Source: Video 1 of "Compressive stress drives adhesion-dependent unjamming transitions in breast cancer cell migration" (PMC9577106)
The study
The authors apply a steady vertical load to confluent sheets of breast epithelial cells, either non-tumorigenic human MCF10A or metastatic mouse 4T1, and test how compression affects collective migration, cell shape, adhesion and traction.

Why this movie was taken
It is the uncompressed control (0 Pa) for MCF10A in the scratch-wound assay; the paper's negative control is an agarose cushion without the weight. A confluent monolayer was scratched with a p-200 pipette tip and returned to complete medium. White dots are cell nuclei labelled with Hoechst 33342; cell bodies and borders are not labelled. The black diagonal band in the first frame is the scratch. Single panel, wide-field fluorescence, 4x objective, one frame every 30 min; the printed clock (hours:minutes) runs from 00:00 to 15:00. No scale bar in the frames.

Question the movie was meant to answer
How do the cells at the wound edges and further back in the sheet behave over time after scratching, without compression?

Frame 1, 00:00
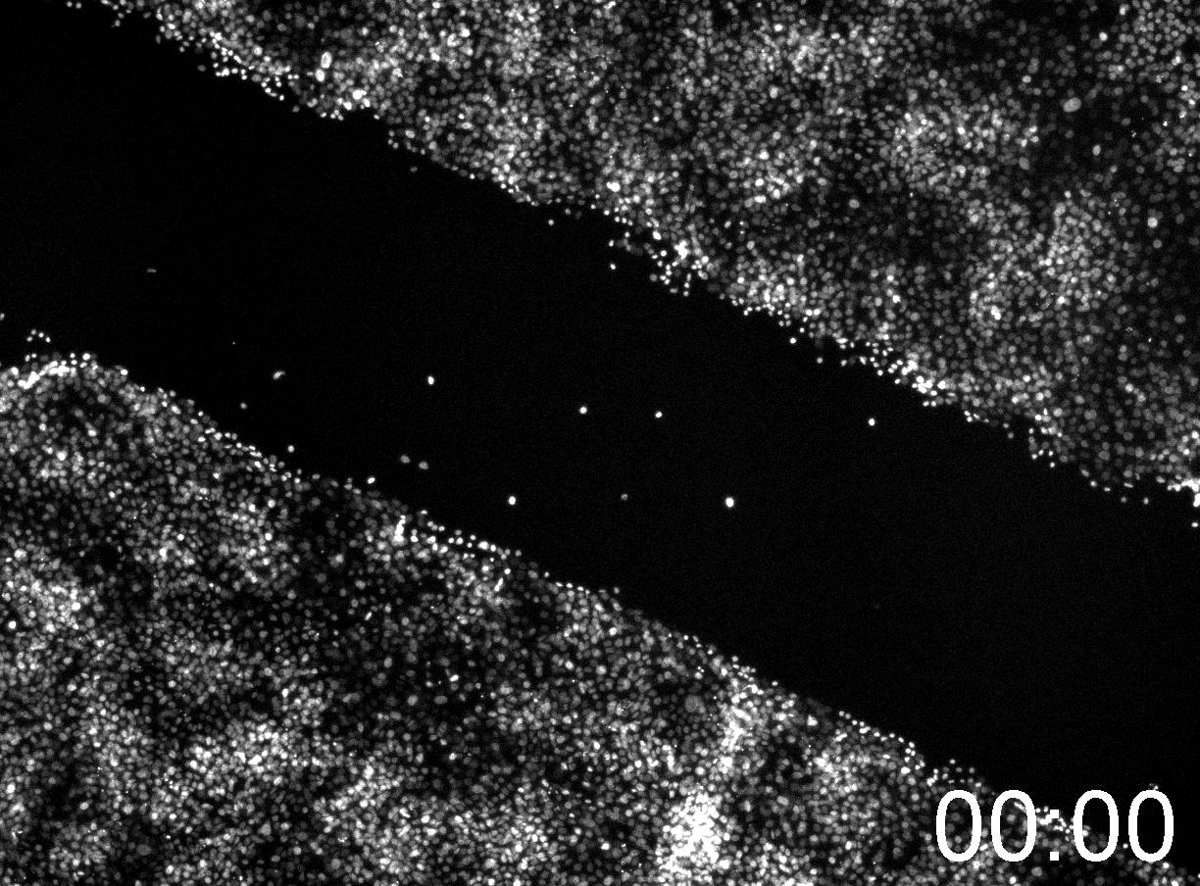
The system is a confluent sheet of MCF10A cells, non-tumorigenic human mammary epithelium, held together by E-cadherin junctions coupled to actomyosin and anchored to the substrate by integrin adhesions. In other epithelial scratch assays, losing neighbours on one side releases contact inhibition. Edge cells then polarise Rac-driven lamellipodia into the free space, damaged cells release ATP and EGFR ligands, and tension through the junctions draws the rows behind into motion. This uncompressed run sets the baseline for how fast the edges advance and how deeply movement spreads into the sheet. Hoechst reports only nuclei, so protrusions and junctions must be inferred from nuclear movement.

Here the sheet has just been wounded and neither margin has visibly begun to close. The gap is almost free of nuclei, and both margins are fairly straight and roughly parallel, as the tip cut them. Many nuclei at the margins are small, bright and crowded, probably belonging to cells that were rounded, damaged or pushed together by the tip, with chromatin condensed in some. The few isolated nuclei in the gap are probably detached or dying cells left behind. Behind the margins, nuclei are densely packed but unevenly so, suggesting that local crowding, and perhaps some piling up, preceded migration.

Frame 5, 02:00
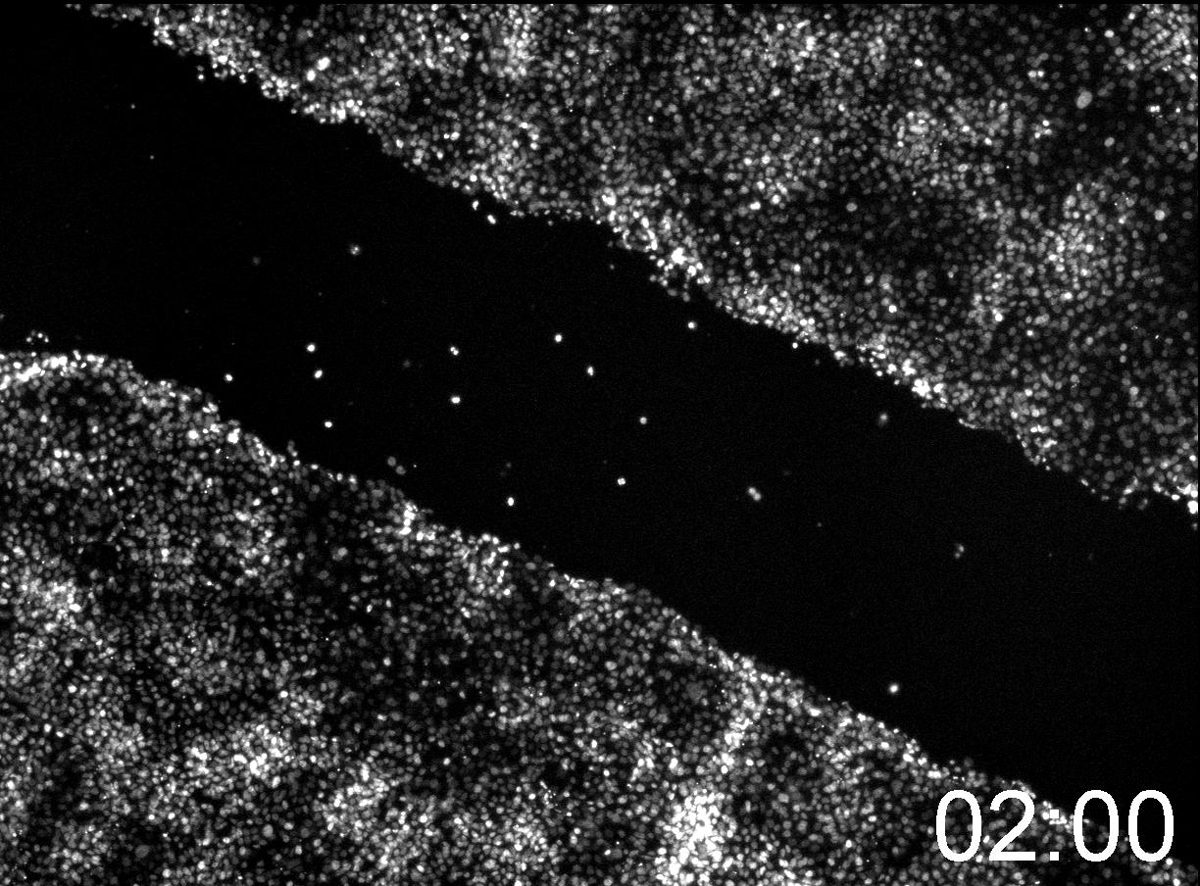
The sheet is just beginning to move, and the cells behind the edge are already part of it. Each margin gains only about one nuclear width, while cells roughly three to eight rows back shift toward the wound by about one and a half widths. Ordinary nuclei thus close up on the small, bright nuclei that had fringed the cut and mostly stayed put, making the margins more continuous. Because the opposing edges move inward, drift alone cannot explain it. Living cells are probably passing damaged ones by extending lamellipodia and building new integrin adhesions while staying joined to their neighbours. No leader-led fingers have emerged.

Movement fades with depth: below one width beyond about eight rows, and nothing measurable beyond about fifteen in the lower sheet. In HGF-treated DA3 and MDCK sheets, acceleration spreads back from the edge as a wave (PMC4109844); here the nearer rows respond within the first hour. Deep in the upper sheet, on the clock side, crowded cells drift away from the wound by one to two widths, so that region has its own flow.

Most isolated nuclei in the gap change position erratically and grow more numerous, fitting loose cells floating or settling rather than pioneers; a couple stay in place and may be attached.

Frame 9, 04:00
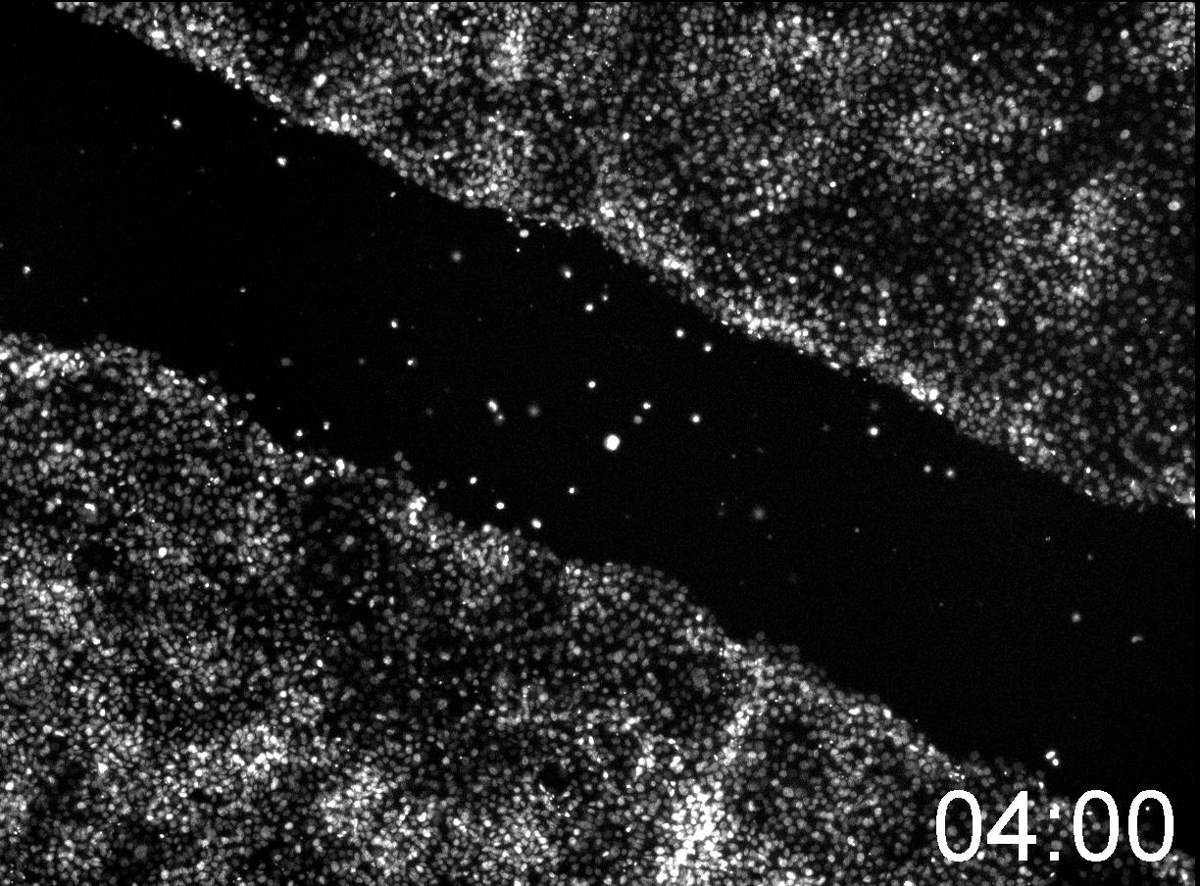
The edge cells are now advancing steadily as a connected front, still slowly: the upper margin gains about one nuclear width and the lower about two, and most of the wound remains open. The clearest gain is on the lower margin, where the edge swells progressively into broad, shallow bulges many cells wide that gain up to about four widths at their crests. Nuclei at the front of these bulges are dimmer and more widely spaced than those just behind, so the cells there have probably flattened and spread as they pulled forward with Rac-driven lamellipodia. No cells visibly break away, which fits intact E-cadherin junctions sharing the pull. Division probably adds little over two hours.

Cells five to eight rows back follow by a little over one width, so pull is probably reaching them. Crowded patches deep in the lower sheet keep their places and outlines, but those deep in the upper sheet toward the clock drift further from the wound, by up to about two widths, against the direction of closure.

The loose nuclei still appear and vanish between frames, as drifting debris would, and do not seed closure.

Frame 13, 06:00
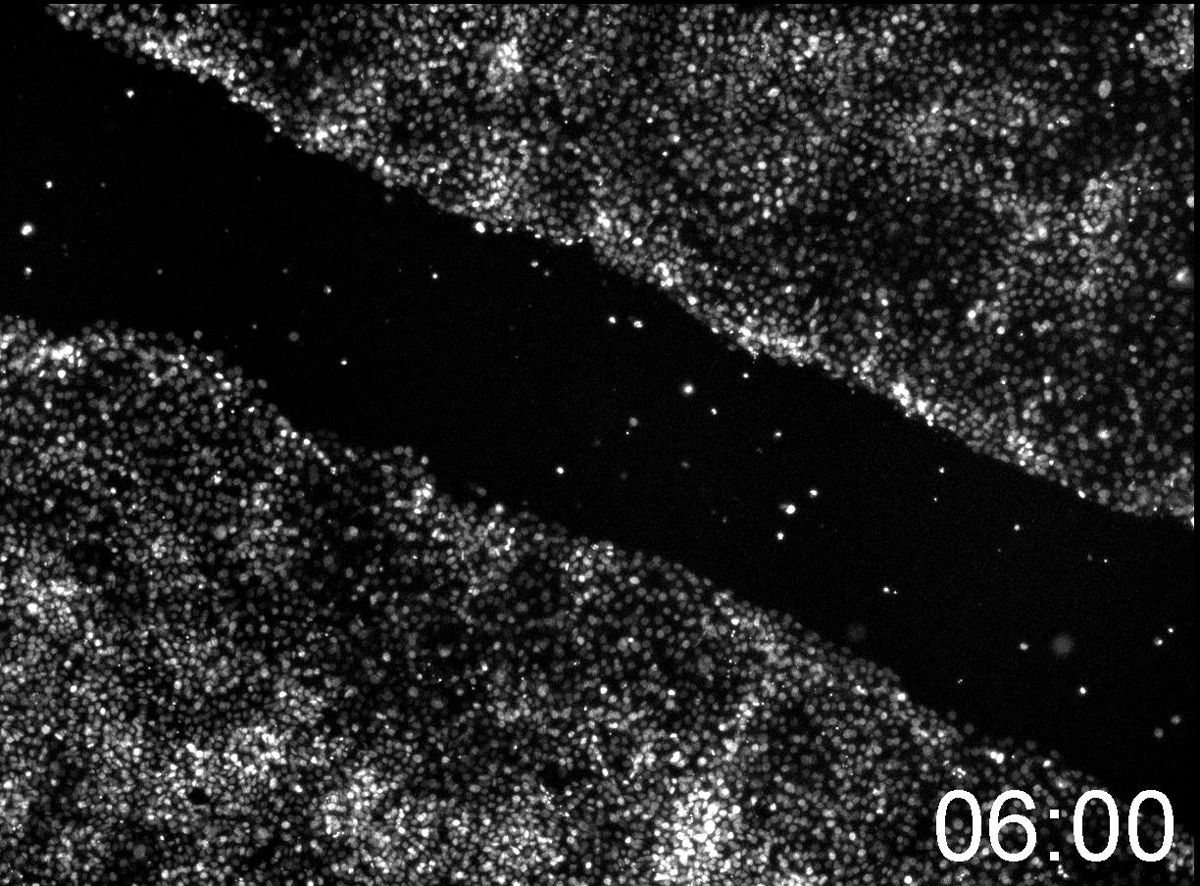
The front now advances more evenly: lagging stretches of the lower margin are catching up, so the broad bulges merge instead of lengthening into leader-led fingers. A notch between two bulges has filled with nuclei over roughly four to six nuclear widths, while the bulge crest beside it gained two to three. A likely reason is that cells in the notch are pulled along by E-cadherin junctions with faster neighbours; a contractile actin cable along the concave edge could do the same, but Hoechst cannot separate these.

Along much of this margin, dimmer, roomier nuclei now sit ahead of the brighter crowded band, supporting spreading of the front cells. The upper margin advances more slowly, by one to two widths against two to three, and keeps its crowded, bright rim, perhaps because damaged or packed cells hinder protrusion there.

Deep lower patches hold position, though a crowded streak just behind the lower front looks more diffuse, a hint that its cells are spreading apart as the edge moves on. Deep upper cells toward the clock still drift away from the wound, by up to about two widths. Most of the gap remains open.

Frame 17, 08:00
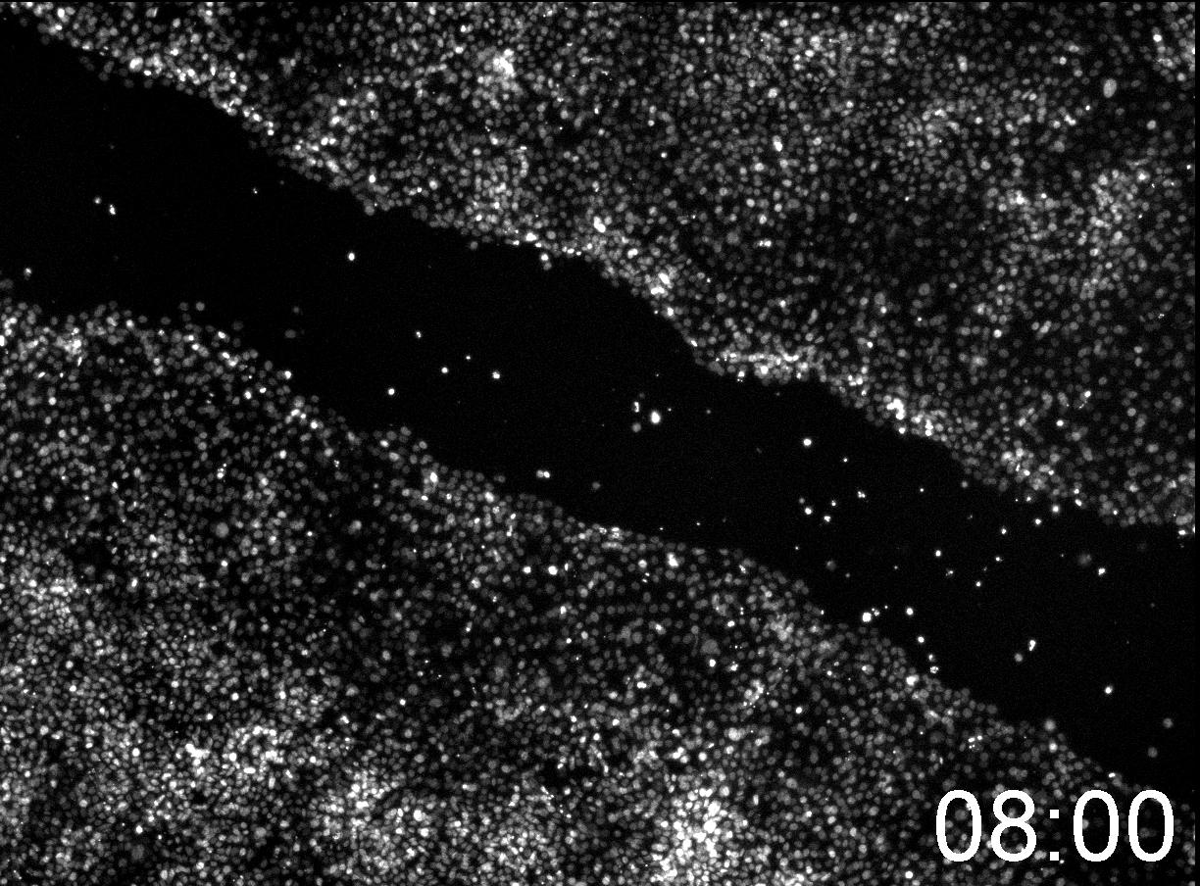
The upper sheet is catching up: its edge cells now advance nearly as far as the lower front, by about two and a half nuclear widths against three, so both sides contribute to closure. The clearest change is a broad shoulder on the upper margin that moves out by three to four widths, and further along its flank the gap narrows by about a quarter. Its bright, crowded rim travels forward with it, which weakens my suggestion that packing hinders protrusion there. These cells are probably being carried as a cohesive group, pulled or pushed by attached neighbours, although cells hidden beneath the bright nuclei could be crawling.

Behind the lower front, movement falls off over many rows. Cells five to eight rows back advance by about one width, and a large nucleus among them by about two, so the zone of roomier nuclei ahead widens. This supports spreading of the front rows, with some pull reaching ten or more rows back. Deep lower patches stay put; the deep upper cells toward the clock still drift from the wound, but more slowly. No cells lead out as fingers.

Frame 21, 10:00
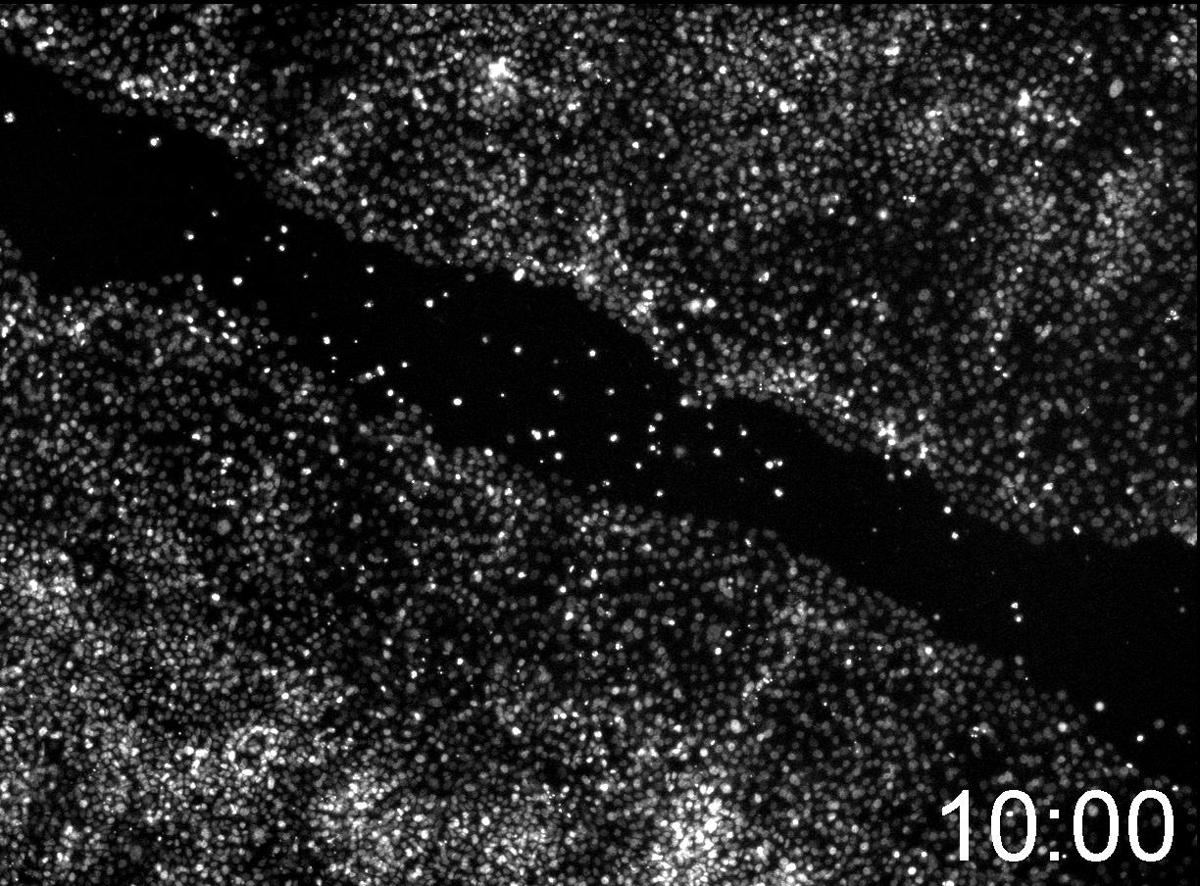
Closure is now nearly symmetrical and faster: both fronts advance by about four nuclear widths, narrowing the middle of the gap by roughly a quarter to a third without yet meeting. Only the upper margin nearest the clock lags, gaining about half as much. The margins remain unbroken apart from two or three nuclei beginning to protrude at the corner of the upper shoulder, so the cells probably keep sharing the pull through E-cadherin junctions rather than following leaders.

On the upper shoulder, dimmer, better separated nuclei now emerge ahead of the bright, crowded rim, which moves forward more slowly than the edge and loosens. This favours front cells crawling and spreading over a purely carried group, and resembles the earlier behaviour of the lower front. Cells five to eight rows back still move little more than they did at the start, by one to two widths, so the extra speed comes mainly from the front rows drawing ahead and spreading. Deep lower patches hold position, and the drift deep in the upper sheet continues slowly.

Loose nuclei shift into the middle of the gap abruptly late in the interval and then change positions, too fast for migration or division; drifting detached cells remain the likely explanation.

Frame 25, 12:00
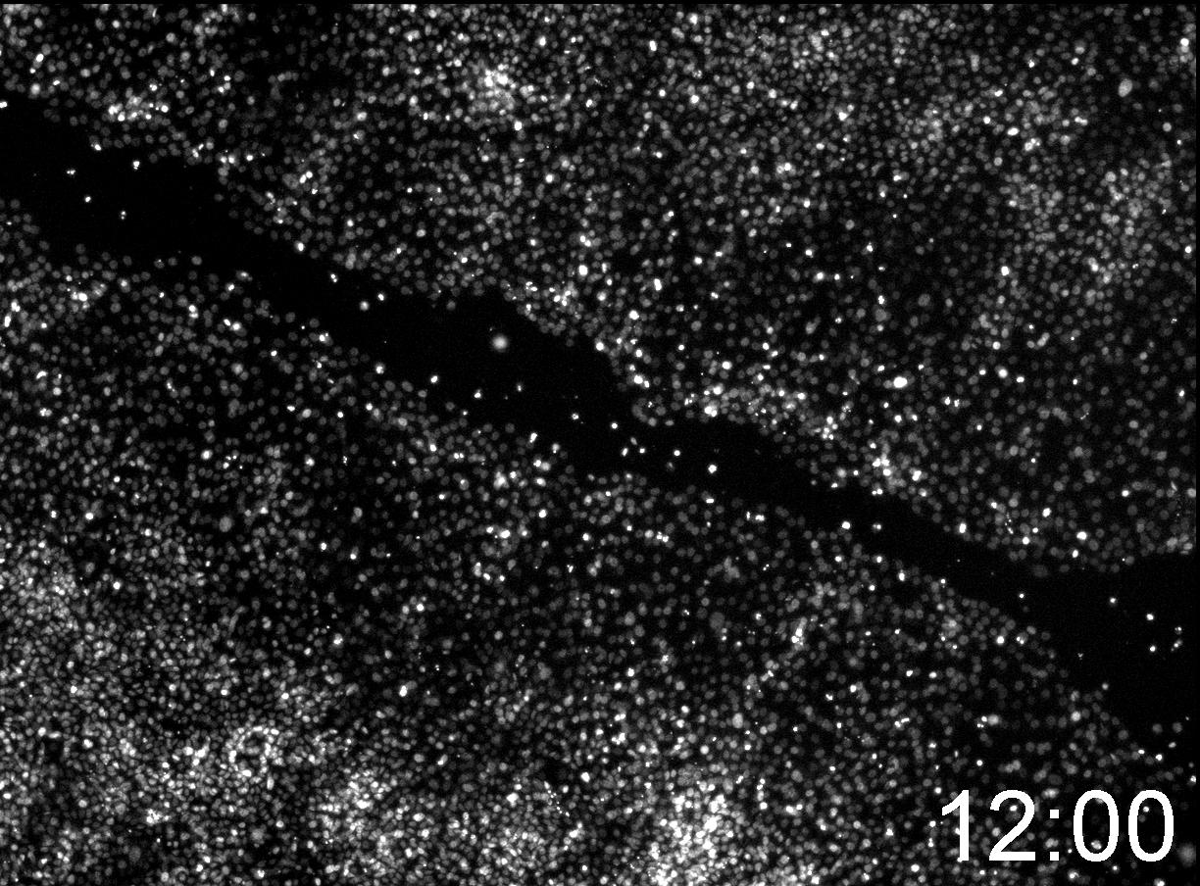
Closure has picked up somewhat: both fronts still advance together, by nearly five nuclear widths, so the gap shrinks to roughly half its width along several stretches. The fronts have not met, and the end nearest the clock lags with a wide opening. Because progress continues through the interval and nuclei at the fronts stay contiguous, attached cells are probably still crawling and spreading together. Counted nuclei in the field have risen by almost a fifth since scratching, partly because loosening makes crowded nuclei easier to count, so division may contribute, but its share is not resolved.

At the corner of the upper shoulder, the small knot of nuclei pushes out further beside a lagging bay and stays joined to the sheet. This is the closest thing yet to a leader-led finger, but it is blunt and only a few cells wide, perhaps a local traction hotspot.

Crowded groups just behind the upper margin also move gapward, but less than the edge, suggesting that pull weakens through successive rows: front cells cover two to three times the distance of those five to eight rows back. Deep patches in the lower sheet keep their outlines, so strong gapward movement remains near the wound.

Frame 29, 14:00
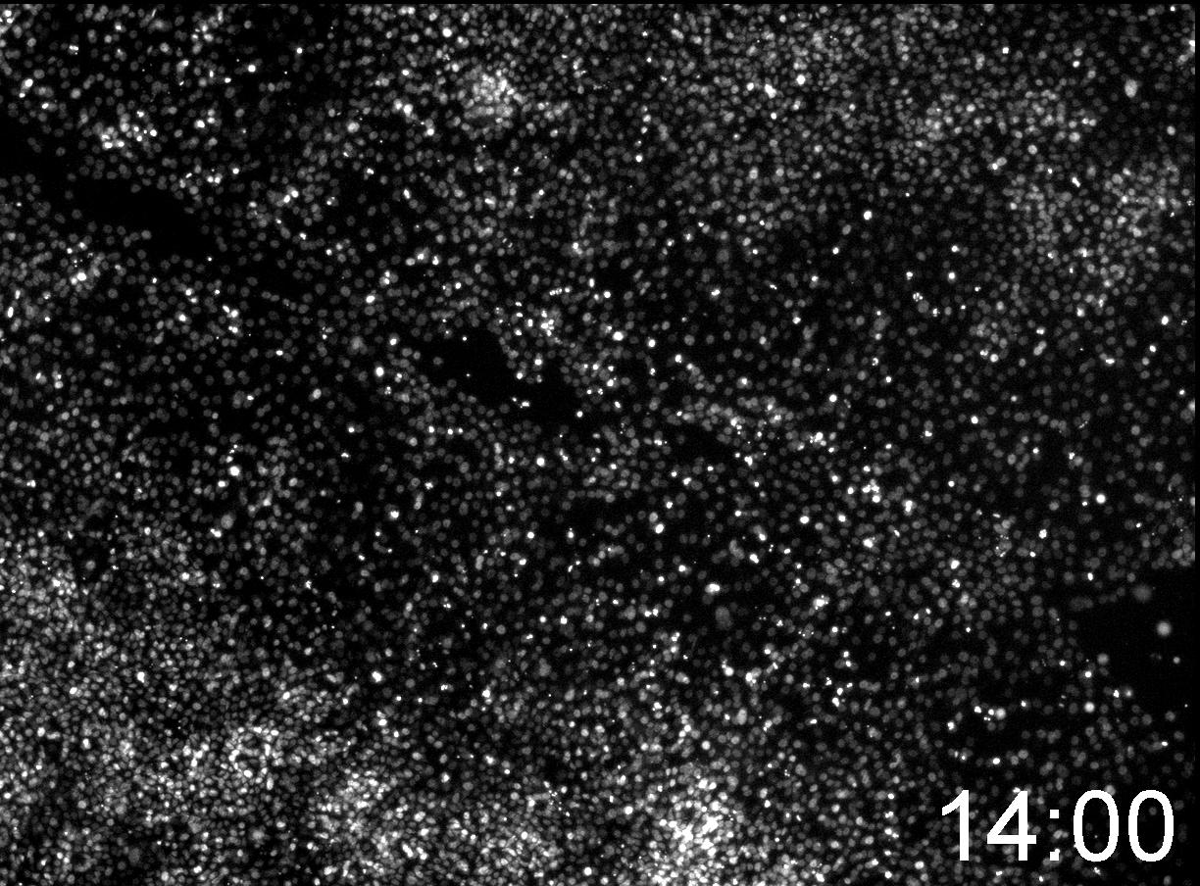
The two fronts are now meeting, and the wound is healing from a single open channel into one sheet with a few residual holes. The narrowest stretch, between the upper shoulder and the clock-side opening, bridges first around 13:00 and is almost entirely closed by 13:30. The small knot beside the lagging bay joins the opposite sheet by 13:30, and by 14:00 the bay is enclosed, shrinking but still open. Contact thus follows local gap width rather than a general burst of speed, since each side closes the last gap at about two nuclear widths per hour, much as before.

Once joined, nuclei along the seam stay separated, with no obvious pile-up. Cells just behind the seam keep converging for now, only slightly slower, so contact does not halt them at once. They probably reduce protrusion and build new E-cadherin junctions, as in other epithelia. Crawling or an actin cable around the bay could be closing it; Hoechst cannot distinguish them.

Nuclei around the seam are dimmer and, at roughly 55–60% of the density deep in the lower sheet, sparser, so cell spreading probably covers much of the gap. Deep lower crowded patches still hold position. The openings at both ends remain, though smaller.

